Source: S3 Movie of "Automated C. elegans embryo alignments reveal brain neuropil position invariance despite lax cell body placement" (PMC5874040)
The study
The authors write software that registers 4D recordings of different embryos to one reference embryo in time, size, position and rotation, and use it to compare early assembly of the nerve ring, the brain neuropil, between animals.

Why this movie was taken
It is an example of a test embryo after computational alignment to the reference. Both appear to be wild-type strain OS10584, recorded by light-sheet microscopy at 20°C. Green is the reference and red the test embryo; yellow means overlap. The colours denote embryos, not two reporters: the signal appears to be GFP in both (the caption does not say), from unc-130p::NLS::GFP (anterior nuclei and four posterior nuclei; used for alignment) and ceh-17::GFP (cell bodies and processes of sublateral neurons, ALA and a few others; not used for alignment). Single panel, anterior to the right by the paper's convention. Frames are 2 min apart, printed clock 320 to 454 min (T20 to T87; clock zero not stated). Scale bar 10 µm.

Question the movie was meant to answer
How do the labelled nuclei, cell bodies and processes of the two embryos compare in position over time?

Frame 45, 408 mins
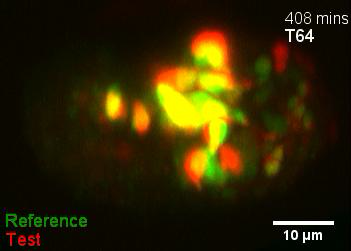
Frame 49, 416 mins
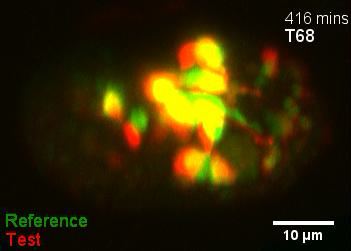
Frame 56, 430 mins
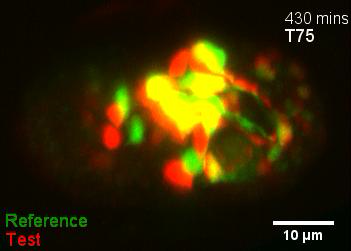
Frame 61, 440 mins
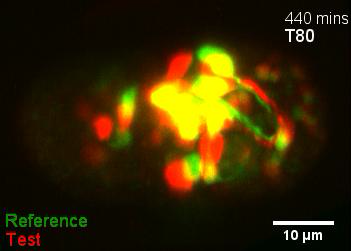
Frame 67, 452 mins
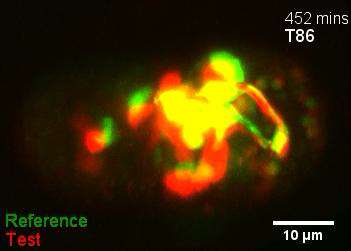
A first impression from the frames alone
The same lateral group appears to send elongated bodies toward the centre twice in the test embryo. Seen: the teardrop thins its link to the group at 400-416 min. From about 430 min a spindle-like swelling occupies this link, becomes two side-by-side strands or narrow bodies by 438-440 min, and then one broad body by about 450 min. Inference: cells may follow one another along a shared track, with the first cell's tail guiding the next, or a nucleus may be moving inside a long cell. Bodies at other depths coming into view could look similar.

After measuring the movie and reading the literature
A nerve cell may bulge back outward
In one worm embryo of the two compared, what looked like a second cell crawling inward along the first one's track is better read as one nerve cell pulling in and then bulging back outward, although the flat movie cannot rule out a rotation or another cell.

The test that would settle this, following nuclei in three dimensions, cannot be run on a flat movie, and the event is one case: it occurs in one of two embryos.

As the worm's nerve ring forms, the first reader saw a teardrop-shaped cell draw towards the centre, and then what looked like a second cell following along the same track. The changes in shape are real; the succession of two cells is not supported.

Around 408-426 min the link between the central mass and the lateral group narrows from about 23 pixels to 0-5, leaving a tapered body with two separate lateral cells at its tip. The reference does something similar. Then, in the test embryo only, the link refills to 20 pixels by 440 min and 25 by 448 min, while the reference cell's outer end stays near the mass. The medial end thickens first, and the only candidate follower, the right-hand lateral cell, keeps its outer edge in place. The lateral complex then grows at its inner side, as if that cell stayed there. The "two strands" are a display effect: the reference's thin process drawn over one red body.

The paper's Fig 6B, apparently the same pair, shows one smooth bright body labelled SIBVR, paired with the reference's central SIBVR, with a dimmer lateral group still outside. The authors named cells by earlier overlap in full stacks, and call the names tentative. My best reading, about 55%, is one cell that pulled in and then bulged back out.

Several measurements weaken it. The narrowest point stays still for twenty minutes and moves outward only as the lateral cell merges. Red area rises rather than being conserved. The opposite side of the test embryo's pattern shifts 16 pixels against 10 in the reference, and embryos of this kind rotate by up to about 90 degrees before correction, so a change of projection remains possible, as does another central cell sliding out of the saturated mass.

Seen: one broad body that thickens from its medial end. Untested: its identity, its movement in depth, and any cause. The paper already reports that these cell bodies end in variable places; only the possible path is new. The nearest described movement is in RIV and AVB, whose bodies move after their axons grow. Both other movies show the reference embryo.

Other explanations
1. Second lateral cell (R) enters the link, about 0.10. For: R touches the column from f52 and merges at f59-61; the constriction vanishes only after R merges. Against: medial end thickens first, R's outer edge is fixed, Fig 6B shows a dim lateral group outside one bright body.
2. Another central cell slides out, about 0.12. For: direction; rising red area; saturated origin. Against: authors pair the body with SIBVR.
3. Roll or registration change reveals or reprojects a body from another depth, about 0.18. For: embryos rotate by up to about 90 degrees and are corrected computationally (Fig 4C); full alignment reaches about 60-70% pixel overlap; top-side shift of 16 px in test against 10 in reference. Against: width changes fivefold while R's outer edge stays put.
4. Brightening/saturation of an unchanged process, about 0.05. For: saturated area rises two- to threefold. Against: width at threshold 245 goes from 0-1 to 16-23 px at y152; Fig 6B shows a sharp-edged body.
5. Two strands as two cells: rejected.

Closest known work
Nearest: PMC5874040 (source, opened). Same: apparently this very body, labelled SIBVR, and SubL soma variability of micrometres. Left as new: only the time course in one embryo, in and then possibly back out.
PMC5253673 (opened by keyword passages): AVB and RIV cell bodies move after axon growth, laying down the proximal axon (retrograde extension). Differs: other cells, one direction.
PMC11238089 (opened by keyword passages): live imaging of pioneer axons including SIBV and SIAV; no soma reversal in the passages read.
PMC4764590 (opened by keyword passages): variable CAN and ALA positions in later embryos.

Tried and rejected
Embryo-outline drift control at a low threshold filled the box and was uninformative. Broad-strip row widths mixed link with R. The moving minimum-width row was first read as outward travel; it coincides with R merging, so I downgraded it. Column tip after about f60 includes R and is not quoted as displacement. Area conservation as a one-cell test failed because total red area rises. The f41-54 thinning is a visible case that the width measure detects. 3D/nuclear tracking and a second test embryo: not available.

